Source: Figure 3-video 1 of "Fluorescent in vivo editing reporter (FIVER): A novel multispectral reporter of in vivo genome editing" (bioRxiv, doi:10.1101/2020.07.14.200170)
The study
The authors adapt the mTmG mouse, in which cells make membrane-tagged tdTomato, so that different repair outcomes after CRISPR cutting are read by colour and location of fluorescence.

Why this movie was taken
To follow reporter signals in living cells. Primary mouse embryonic fibroblasts from FIVER mice were nucleofected with a Cas9/guide plasmid, alone or with a minicircle repair template (HDR or HITI), then imaged by confocal every 10 min for 48 h. Single z-slices, cropped around tracked cells. The legend lists three parts: (A) NHEJ, (B) HDR, (C) HITI; they seem to be joined one after another in this file, but the frames seen carry no condition labels. Magenta: membrane tdTomato (unedited reporter). By design, membrane EGFP reports NHEJ, nuclear EGFP HDR, and nuclear TagBFP HITI; EGFP is probably yellow or green and TagBFP probably cyan. Blue: Hoechst-stained nuclei, in the NHEJ and HDR parts only. The printed clock appears to be hours:minutes and may restart between parts. Scale bar 20 µm.

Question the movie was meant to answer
Does each fluorescent signal change in the cells over time, when, and where in the cell?

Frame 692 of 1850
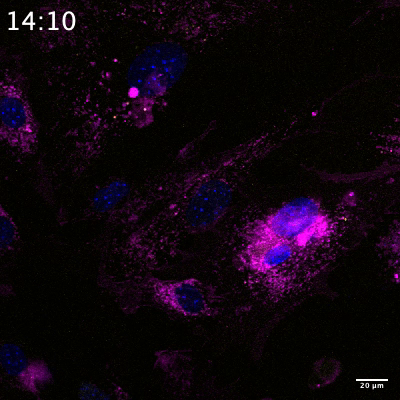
These are primary mouse embryonic fibroblasts carrying an mTmG-type reporter, in which a ubiquitous promoter drives membrane-tagged tdTomato and a downstream EGFP stays silent. In this design Cas9 cuts around the tdTomato cassette. End-joining that removes it should give membrane EGFP, while templated repair should put EGFP (HDR) or TagBFP (HITI) in the nucleus.

The NHEJ part shows that switch. The tracked fibroblast starts with tdTomato alone. EGFP tints its whole outline from about 15:00–18:00, when its EGFP-to-tdTomato ratio is about three times that of neighbours, is unmistakable by 22:00 and keeps rising to 54:00. It follows lamella and processes, as a membrane protein should. tdTomato barely falls for the first ten hours, then drops to under a fifth by 54:00 while an unedited neighbour stays bright. Loss of the tdTomato source followed by slow turnover explains this. No division is seen. The cell touching it also gains EGFP but keeps strong perinuclear tdTomato, perhaps from more old protein or an uncut allele.

At 14:10 on the HDR clock the culture reads as unedited. Hoechst marks interphase nuclei with chromocentres, and tdTomato sits in perinuclear granules and thin processes. The tracked cell has a dim nucleus and one long process. A neighbour is intensely labelled around two unequal nuclei. No nucleus shows convincing EGFP.

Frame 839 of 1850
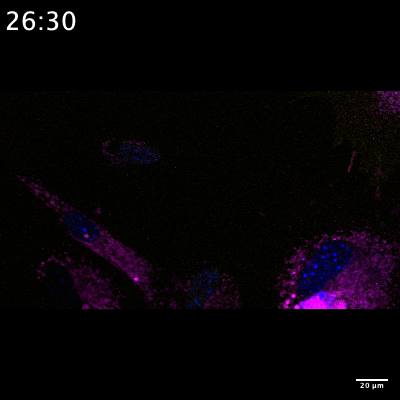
The fibroblasts keep moving and reshaping over these 12 hours, but none in view has clearly switched its nucleus to a repair reporter. The strongly labelled neighbour keeps its two nuclei together inside one tdTomato-rich cytoplasm, which favours a binucleate cell, though overlap remains possible.

The tracked fibroblast is under tension. Its nucleus is drawn into a thin spindle along the long process by 19:10. At 19:30 that place is empty, and the centred nucleus lies roughly 120 µm away in a granular, tdTomato-labelled body trailing a fine fibre back towards the old site. Release of the stretched tail and recoil would explain this, although a switch to another cell cannot be excluded. From then on one dim Hoechst nucleus can be followed without a break to 26:30, still without EGFP above background. Different neighbours surround it, so their dimmer tdTomato is not evidence of reporter loss.

Nearby, a spindle-shaped fibroblast stretches into a long, narrow process, as polarised migrating cells do. A large cell carries a compact Hoechst- and tdTomato-bright mass against its indented nucleus, probably a condensed dying neighbour or engulfed remains; nucleofection often kills some cells.

A faint, broad EGFP-like sheet appears at the field edge by 26:30. It could be early membrane EGFP in a flattened cell, but background is possible.

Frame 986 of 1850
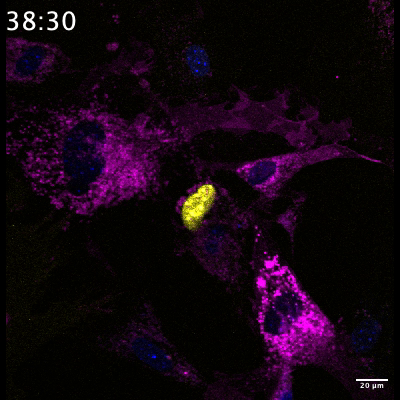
The tracked fibroblast now behaves as HDR predicts: it makes EGFP that collects in its nucleus. That nucleus stays at baseline to about 28:50, gains a faint EGFP tint at 29:50–30:30 and is clear at 32:30. It then brightens steadily to fill the nucleus by 38:30. EGFP is densest over the Hoechst chromocentres, at about twice the nuclear median, so it probably associates with chromatin as well as being imported.

A rise over 8–9 hours without a visible division fits a repaired locus transcribing continuously, with stable EGFP retained faster than it is lost. Cutting and repair must have come earlier. tdTomato stays beside this nucleus throughout, probably old protein, though an unedited allele could also supply it.

Other cells in the same culture seem to have repaired by end-joining. The faint sheet is a flattened cell with a scalloped lamella; EGFP covers the lamella while tdTomato stays perinuclear, as in the NHEJ cells, and unedited cytoplasm of similar brightness lacks EGFP. At 30:30–31:30 a second, much brighter cell edge enters nearby as a thin EGFP-filled process, again outlining the cell rather than a nucleus. Both are probably membrane EGFP, so nuclear EGFP is not the only outcome here. The other nuclei nearby remain EGFP-negative.

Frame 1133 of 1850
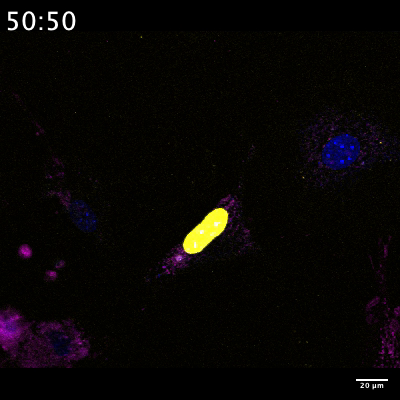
The HDR-edited cell keeps its EGFP strictly nuclear while it leaves the crowded area and migrates. Its nucleus brightens further by 40:30 and is at display saturation over about nine-tenths of its area by 41:30, so any later rise or plateau cannot be read. Hoechst chromocentres still show through the EGFP at 50:50, and no division is seen, consistent with continued interphase expression.

The nucleus bends by 44:30, folds until its section is about half at 45:30, reopens by 45:50, narrows by 46:50, looks notched at 48:50 and is a straight rod again at 50:50. Changing cytoskeletal forces in a moving spindle cell probably deform it, though a tilted optical section could exaggerate the folds. No EGFP spills into the cytoplasm, arguing against lasting envelope rupture.

Away from neighbours, the cell's own tdTomato is clearly sparse, granular and perinuclear, probably residual protein; much of the brighter tdTomato beside it earlier was probably theirs.

A second EGFP-outlined sheet, on the opposite side of this cell from the first, retracts at 41:10–41:50 and leaves a branched arm without a nucleus. By 43:50 the arm leads back to an EGFP-positive sheet at the field edge. Signal that follows lamella and arm alike fits membrane EGFP from end-joining in another cell.

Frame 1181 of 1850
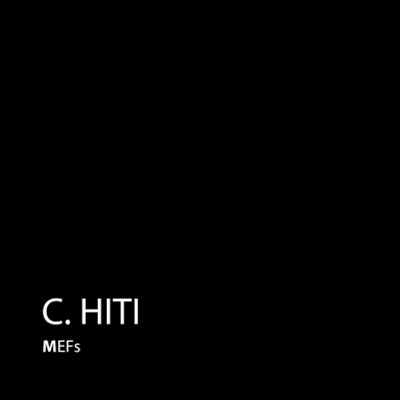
The HDR-edited fibroblast holds its EGFP in the nucleus until its sequence ends at about 54:30, roughly 24 hours after first appearing, with no visible division, as expected of a permanent edit giving stable expression.

The nucleus swings to a new axis by 51:30, broadens by 52:50 and is indented again at 54:10–54:30, without EGFP leaking out. These reversible changes support cytoskeletal forces bending an intact nucleus. Residual tdTomato stays concentrated around a bright focus at one nuclear end, probably Golgi or recycling endosomes.

The neighbouring fibroblast remains EGFP-negative, showing that editing differs between cells in one culture. At 54:30 another neighbour enters with EGFP over its whole spread body and along many fine, straight fibres, probably retraction fibres or filopodia. That is the membrane pattern expected of end-joining, so the culture given the HDR template contains both outcomes. A cell with diffuse Hoechst-channel and tdTomato signal crosses from 52:50 to 53:50, perhaps loosely attached or dying.

The title card for HITI follows, and no HITI cells are visible yet; the design predicts nuclear TagBFP.

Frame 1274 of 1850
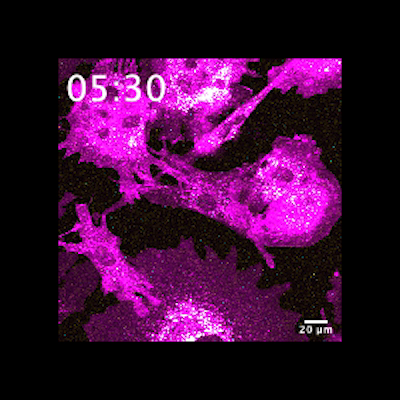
The HITI sequence opens with fibroblasts still in the unedited reporter state: at 05:30 on the restarted clock every clearly outlined cell carries tdTomato, and no nucleus shows TagBFP. In HITI, Cas9 also cuts the donor, and end-joining ligates it into the genomic break, so unlike HDR it does not depend on S/G2 homologous repair. TagBFP must still be transcribed, made, matured and imported, so its absence does not show whether integration has already happened.

Without Hoechst, nuclei appear only as dim ovals within tdTomato-rich cytoplasm. The large spread cell concentrates tdTomato around its centre, probably in Golgi and endosomes, and has a thin, much dimmer lamella with pointed margins. Other cells extend broad lamellae or narrow processes that touch neighbours. The whitest patches lie outside the nuclei, so they do not match HITI; strong tdTomato bleeding into other channels, or autofluorescence, is more likely. Isolated specks look like detector noise.

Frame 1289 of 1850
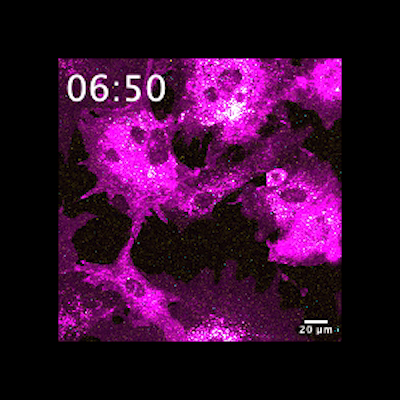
The fibroblasts spend these 80 minutes remodelling adhesions and contacts rather than changing reporter state: tdTomato stays on and no nucleus gains TagBFP. The cell kept central by the crop, presumably the tracked one, draws in from a broad sheet to a narrower, granular body. A gap opens between it and its large, lobed neighbour by 06:10 and widens, probably as actomyosin contraction pulls on weakening adhesions. Its nucleus remains a dim oval, so it is still at baseline.

Nearby, a spindle cell stays narrow until 06:10; by 06:30 a thin, dim sheet occupies its place, with a nucleus-like oval at 06:50. It has probably flattened, spreading its tdTomato over more area, though another cell could have moved in.

A tdTomato-rimmed body beside the lobed cell's nucleus, clear at 06:30 and 06:50, could be a large vacuole, engulfed remains or a small rounded cell. Several tdTomato-poor ovals in two large cells suggest multiple nuclei, but without Hoechst, vacuoles remain possible.

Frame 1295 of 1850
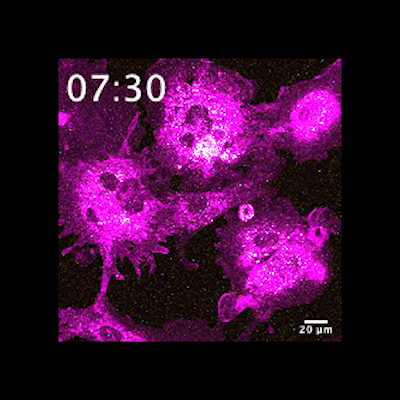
The presumed tracked fibroblast is migrating past its neighbours while still reading as unedited: tdTomato persists and its nucleus gains no TagBFP. Between 07:10 and 07:30 it shifts by roughly a nuclear length or more toward the large tdTomato-bright cell, closing the gaps between them. A thin, curled process on the side it left is probably a retracting tail, suggesting front adhesion with rear release.

The neighbour with several tdTomato-poor ovals pulls back its lower margin into finger-like projections, probably retraction fibres held by remaining adhesions. The lobed cell draws in and by 07:30 carries tdTomato-rimmed loops at its margin, perhaps folded ruffles or blebs; a straight cut through it at 06:50, probably an image seam, makes their onset uncertain.

The rimmed body now lies farther from that cell's nucleus, over thin lamella, favouring a small rounded cell or remnant over a vacuole.

A compact TagBFP-like patch appears near the field edge only at 07:10; whether it is an edited nucleus or debris is unresolved.

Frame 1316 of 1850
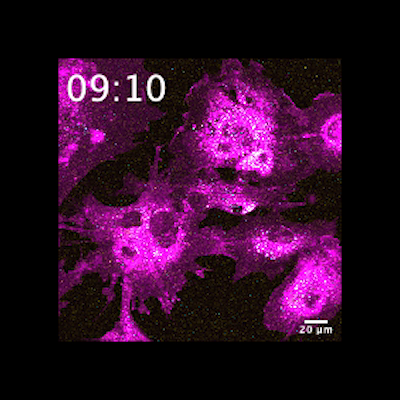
The unedited-looking fibroblasts are sorting themselves out by migration. The tracked cell keeps tdTomato around a dim nucleus that still lacks TagBFP. Several neighbours shift together relative to it, suggesting it travels about 30 µm toward the tdTomato-bright cell's side.

The "lobed cell" now looks like two: a slanting cleft, just visible at 07:30, is clear at 07:50, and by 08:30–09:10 a smaller, spreading cell with its own nucleus-like oval has separated from a smoother neighbour. No mitotic rounding was seen, so touching cells parting is likelier than division.

The rimmed body meets the tracked cell's margin at 07:50–08:10. By 08:30–08:50 a second tdTomato-poor oval ringed by tdTomato-rich cytoplasm occupies that place, and at 09:10 it is flattened into a bright crescent at the edge. The cell has probably taken the body in, or spread over it, although another overlapping cell is possible.

The multi-oval neighbour holds on by spiky, probably adhesion-anchored fibres as gaps open. A TagBFP-like patch briefly enters at the field corner at 07:50; its identity remains unresolved.

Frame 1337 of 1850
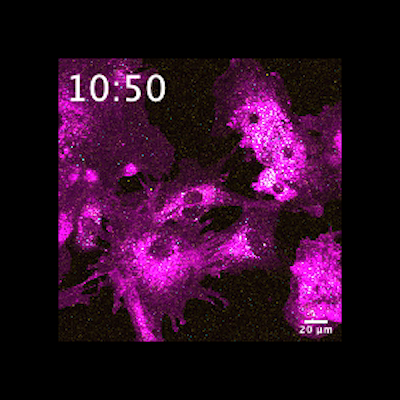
Nearly 11 hours in, the fibroblasts are still only migrating and reshaping: the tracked cell's nucleus becomes clearer as a tdTomato-poor oval and gains no TagBFP. If integration has occurred, its product is still below detection. tdTomato gathers beside this nucleus as the cell body compacts by 10:50. A tdTomato-rimmed void stays at the cell's margin from 09:10 to 10:30, changing between crescent and loop, and by 10:50 a second, dimmer oval lies beside the nucleus. It occupies the place where the rimmed body joined this cell, so an engulfed body or large vacuole is likelier than a second nucleus; curled membrane is also possible.

The tdTomato-bright neighbour changes from broad to elongated by 10:10, then keeps a ragged edge facing the widening gap, as a contracting, detaching side would. Nearer the lower neighbours, a bright protrusion links two cells around 10:10–10:30, then a gap separates them by 10:50.

One oval of the multi-oval neighbour shifts outward by 09:30, and a distinct cell with its own oval lies beside it at 10:50. Overlapping cells therefore probably explain some of its apparent extra nuclei.

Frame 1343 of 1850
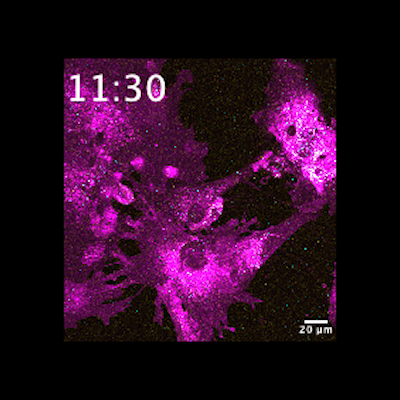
The tracked fibroblast has probably reversed direction and still reads as unedited: tdTomato persists and no nucleus gains clear TagBFP. Between 10:50 and 11:30 its neighbours shift together by roughly 25–35 µm relative to it, so its body appears to move away from the tdTomato-bright cell it had approached. Behind it, a faint process becomes a long arm with a bright tip near that neighbour, probably a trailing tail still held by adhesions, although active extension could add to it. The frilly membrane at the tip may be tail material or debris left as the neighbour's ragged lower lobe pulls in.

The lower neighbour's broad lamella narrows by 11:10 into a taut, smooth-edged process, consistent with contraction between remaining adhesions.

Two tdTomato-poor ovals lie in the tracked cell at 10:50 and 11:10, and at 11:30 the second is reduced to a bright crescent against the nucleus. This continues the rimmed void at its margin, so an engulfed body or vacuole pressed against a single nucleus is the likeliest reading, although two nuclei or a folded one cannot be excluded without Hoechst.

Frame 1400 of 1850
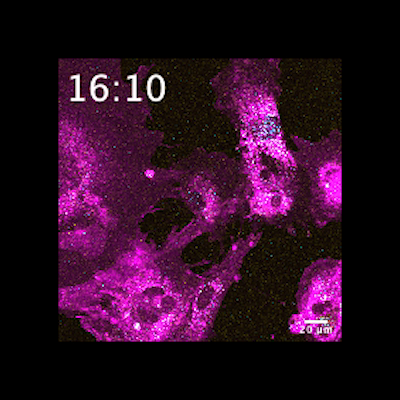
The first credible HITI readout appears, and it is in the tdTomato-bright neighbour: TagBFP collects in one tdTomato-poor oval, faintly hinted at 11:30, visible by 12:50 and clear from 13:30 to 16:10. The TagBFP lies where tdTomato is low, so bleed-through is unlikely. The same cell's round voids stay dark, which identifies the oval as its nucleus and the voids as probable vacuoles. Integration, transcription and TagBFP maturation must have come earlier. Persisting tdTomato is probably old protein, though an unedited allele could contribute.

The tracked fibroblast's nucleus also gains sparse TagBFP-like specks by 15:30–16:10, probably the start of its own expression but still close to noise.

This cell keeps its long arm, reaches the bright neighbour by 14:30, then shortens and broadens as its body moves that way, so the arm acted as a leading process rather than the tail I suggested. The lower cells lose their contact with the bright cell around 14:30, and the freed process shortens and tapers.

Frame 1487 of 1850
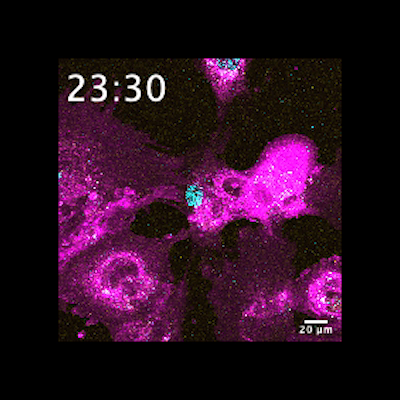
The tracked fibroblast now gives a convincing HITI readout. TagBFP in its nucleus is still sparse at 17:30–18:30, definite by 19:30–20:50 and strong by 23:30. This confirms the earlier specks as the start of expression, with protein made and imported faster than it is lost. The tdTomato-bright neighbour switched on hours earlier, yet the tracked nucleus ends up denser in TagBFP. More edited alleles, stronger expression or concentration in a smaller nucleus could explain that, as could focus. No division is seen in either cell, and both keep tdTomato outside the nucleus, probably as residual protein.

The bright neighbour migrates away, drawing its vacuolated rear into a tapering tail by 22:10. Fragments left near its rear at 19:30 may be shed membrane.

Another, intensely tdTomato-positive cell extends into the vacated space and touches or overlaps the tracked cell. The smooth dome there by 23:30 could be a rounded cell, a large bleb or overlapping cells; mitosis and death cannot be distinguished.

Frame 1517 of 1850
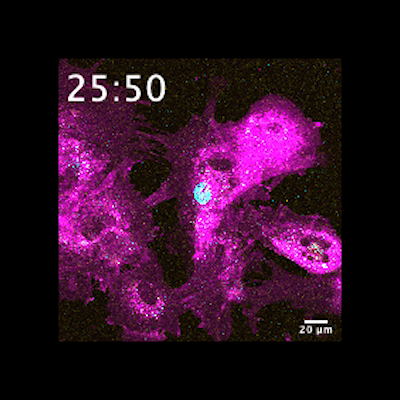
The tracked fibroblast keeps accumulating TagBFP: its nucleus is patchy at 23:30 and almost filled by 25:50, with no division or cytoplasmic spill, consistent with continuing expression and import. From 24:30 tdTomato overlaps part of this nucleus, probably membrane folding or sliding above or below it rather than tdTomato entering it.

The cell also migrates. Most neighbours shift together by roughly 35–45 µm relative to its nucleus, mainly after 24:50, while its tdTomato-rich body stretches into a process in its direction of travel.

The smooth dome flattens from about 24:30, revealing several tdTomato-poor ovals and gaining a broader, spiky margin by 25:30. Re-spreading makes death unlikely, and no mitotic figure or daughter cells are seen. A tapering tdTomato-rich arm still joins or overlaps it with the tracked cell.

The earlier-edited neighbour leaves the field by 24:30. A vacuolated cell entering nearby has central granules bright in several channels, suggesting autofluorescent lysosomes or ingested debris rather than HITI.

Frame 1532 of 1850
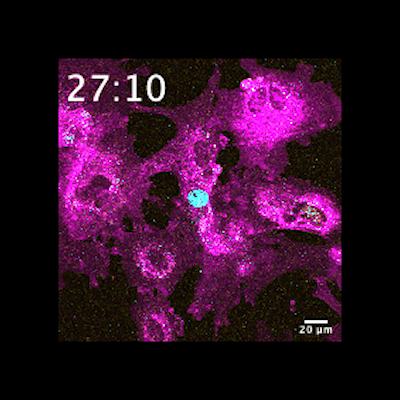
The tracked fibroblast keeps building up TagBFP while it migrates. TagBFP, still patchy at 25:50, fills the nucleus almost evenly by 26:50–27:10, probably near display saturation, so further increases may be hidden. The small dark spots left inside are probably nucleoli excluding the protein. tdTomato overlap fades, probably because membrane slides off or TagBFP outshines it. Sparse TagBFP-like specks beside the nucleus at 26:10–26:30 fade, so they do not establish leakage.

Most neighbours shift together by roughly 25–35 µm relative to this nucleus, so it continues in its earlier direction. Its tdTomato-rich process curves sideways by 27:10. A TagBFP-negative oval stays nearby; it probably belongs to an overlapping cell, since a second nucleus in shared cytoplasm should import TagBFP too.

The intensely tdTomato-positive neighbour loses its tapering connection between 26:50 and 27:10, leaving a gap, probably through adhesion release and retraction. As it spreads, two adjacent ovals emerge, suggesting binucleation, though overlap remains possible. The vacuolated cell's multichannel granules stay central, again unlike a nuclear reporter.

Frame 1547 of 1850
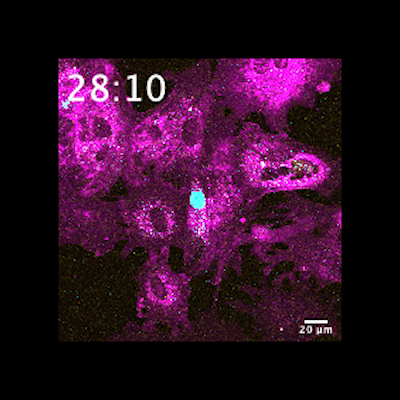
The tracked fibroblast holds its nuclear TagBFP while its body separates from the cell it overlapped. TagBFP stays bright and nuclear; its last small gaps nearly vanish by 28:10, but saturation and focus prevent reading this as further synthesis. The nucleus also becomes slightly narrower across the direction of travel, as mild cytoskeletal squeezing could produce. Whitish specks in the tdTomato-rich cytoplasm ahead of it persist from 27:30, so a little cytoplasmic TagBFP awaiting import is possible, though autofluorescent vesicles are equally plausible.

Most neighbours shift together by roughly 35–40 µm relative to this nucleus, so it keeps migrating the same way; its curved process shortens and straightens. The TagBFP-negative oval drops behind in a separate cell body, with a second oval evident from 27:50, strengthening the overlap reading.

The tdTomato-bright neighbour's paired ovals move together, favouring binucleation. In the vacuolated cell, dark voids change shape, probably vacuoles remodelling, around the same multichannel granules.

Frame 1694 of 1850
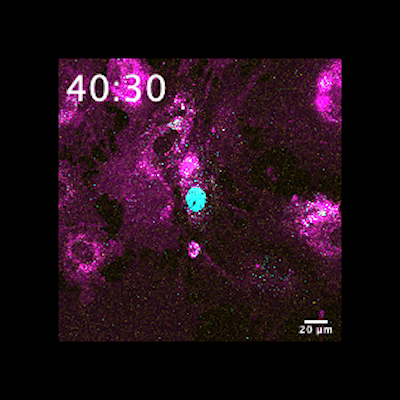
The tracked fibroblast keeps its nuclear TagBFP while the tdTomato around it changes because cells move apart. A tdTomato-rich layer veils the nucleus until 32:10; between about 31:30 and 33:30 a bright cell body slides off to one side, and the veil over the nucleus is gone by 32:50. What remains is a ring of sparse perinuclear specks, thinning a little further by 38:10. A loss this abrupt fits an overlapping cell leaving better than protein turnover. The specks are probably the cell's own residual tdTomato, already low by then, but their decay cannot be timed, especially since tdTomato dims moderately across the field.

The nucleus grows modestly in section, from about 16 × 21 to 17.5 × 22 µm, suggesting interphase growth or flattening, and small, probably nucleolar, gaps reappear. No second strongly TagBFP-positive nucleus appears, arguing against division. Migration relative to its left-hand neighbours slows after 30:10.

A dim, spread cell shows a nucleus-sized cluster of TagBFP specks from about 31:30 to 40:30. Its persistence suggests another weak or out-of-focus HITI nucleus, still unproven. The vacuolated cell narrows by 32:30 around a TagBFP-negative oval, probably its nucleus, with the multichannel granules still alongside.

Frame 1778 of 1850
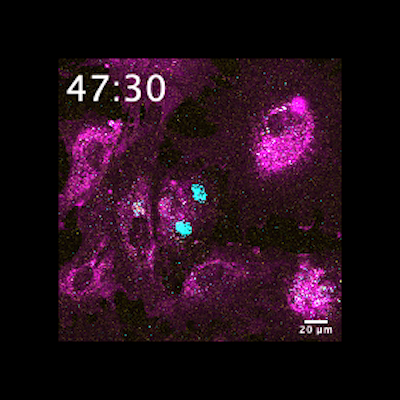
The tracked fibroblast divides and passes its HITI readout to both daughters. Its single TagBFP nucleus, about 17 by 22 µm, is still whole at 45:30. At 45:50 TagBFP is condensed into one mass about 8 by 11 µm, as on a metaphase plate. At 46:10 two masses about 8 µm across lie about 10 µm apart, as in anaphase. By 46:30 two reforming nuclei, roughly 12–13 µm across, are about 30 µm apart, and both remain at 47:30. Interphase nucleus to two daughter nuclei therefore takes about an hour.

Bright TagBFP stays on the condensed chromosomes, which suggests chromatin association; a freely soluble protein should spread through the cell once the envelope breaks down. Its bright area shrinks to about a quarter and then recovers, so condensation, movement out of the optical section, or some release and re-import could all contribute. Both daughters inherited protein and, if the locus replicated normally, the integrated allele. Completed cytokinesis is unproven because sparse tdTomato hides the new boundary.

Neighbours shift together by roughly 60–75 µm, so the cell kept migrating before and around division. The rounded, tdTomato-bright cell now in view lacks nuclear TagBFP, elongates and carries a bleb-like bulge at 47:30. The weak TagBFP cluster leaves the field unresolved.

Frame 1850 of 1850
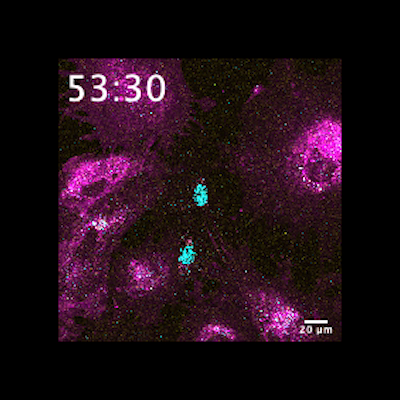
The two daughters now behave as separate edited cells, so cytokinesis has probably finished. Their TagBFP nuclei are about 30 µm apart at 47:30 and again at 49:30, roughly 70 µm apart by 51:30, then drift back to about 50 µm by 53:30, while turning independently. A thin, faint tdTomato process trails from the upper daughter at 51:30–52:30, probably a tail of this migrating cell.

TagBFP stays nuclear in both. The upper nucleus looks sparse at 48:30–50:30 and dense again from 51:30, so nuclear flattening or focus is likelier than protein loss.

The granular tdTomato beside them at 47:30 belongs at least partly to a neighbour, because that body separates from the lower daughter by 53:30. The daughters keep only a few perinuclear specks, consistent with turnover plus dilution at division after the tdTomato source was lost.

The tdTomato-bright cell pushes out bulges on changing sides and withdraws them by 51:30, as reversible blebbing would. It and the other neighbours still show no clear nuclear TagBFP.

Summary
In FIVER fibroblasts, Cas9 cuts around a membrane-tdTomato cassette, and the repair route determines which reporter is made and where it goes. The three parts follow one tracked cell each. In NHEJ, EGFP tinted the whole cell outline from about 15:00–18:00, was unmistakable by 22:00 and rose to 54:00, while tdTomato fell late to under a fifth. In HDR, nuclear EGFP rose from about 29:50, was clear at 32:30, filled the nucleus by 38:30, and stayed nuclear to 54:30 while the cell migrated and its nucleus bent. Other cells in that culture carried EGFP over their outline, as end-joining predicts.

In HITI, all clearly outlined cells were tdTomato-positive and TagBFP-negative at 05:30. A bright neighbour showed nuclear TagBFP by 12:50–13:30. The tracked cell showed specks at 15:30, definite signal by 19:30 and a nearly full nucleus by 25:50. It divided at 45:50–46:10, with TagBFP on the condensed chromosomes, and both daughters kept TagBFP to 53:30. Neighbours remodelled contacts throughout, and most stayed unedited-looking.

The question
The movie answers this well for signal gain, with one tracked cell per route. EGFP in NHEJ is at the membrane, rising from about 15:00–18:00 to 54:00 (frames 157–625). EGFP in HDR is nuclear, rising from 29:50 to saturation at about 41:30 (frames 881–1021) and persisting to 54:30 (frame 1177). TagBFP in HITI is nuclear, absent at 05:30 and 10:50 (frames 1274, 1337), rising from 15:30 to 25:50 (frames 1393–1517), and present in two daughter nuclei at 53:30 (frame 1850). tdTomato stays outside the nucleus and outlasts reporter onset in all three. Its loss is cleanest in the isolated NHEJ cell; in HITI the abrupt drop at 32:10–32:50 is an overlapping cell moving off. Display saturation hides late increases, and onset does not date the cut.

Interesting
1. The NHEJ cell carried both colours for more than a day: tdTomato changed little for about ten hours after EGFP appeared, then fell to under a fifth by 54:00. Slow turnover of old protein, rather than a second, unedited allele, probably explains this. I am fairly sure for this cell, less so for its neighbour, which kept strong tdTomato. Genotyping sorted double-positive cells, or measuring tdTomato decay after Cre removes the cassette, would show when endpoint scoring is safe.

2. Cells given the HDR template gave different outcomes: one nuclear-EGFP cell and several with EGFP over lamellae or fine fibres. Two HITI cells also switched on hours apart. The differences are clear, but their causes are not: plasmid delivery, cutting time or cell-cycle stage could differ. A cell-cycle reporter plus fluorescently tagged Cas9, or Cas9 delivered as protein, would test this.

3. The edited HITI cell divided about 27 hours after definite TagBFP, so nucleofection and cutting did not permanently arrest it. Division is seen directly. TagBFP on condensed chromosomes, and EGFP densest over chromocentres in HDR, suggest both nuclear reporters bind chromatin; unsaturated imaging every minute or photobleaching recovery would test this. Whether both daughters inherited the integrated allele, or only protein, is unknown; clonal growth and junction PCR would settle it.

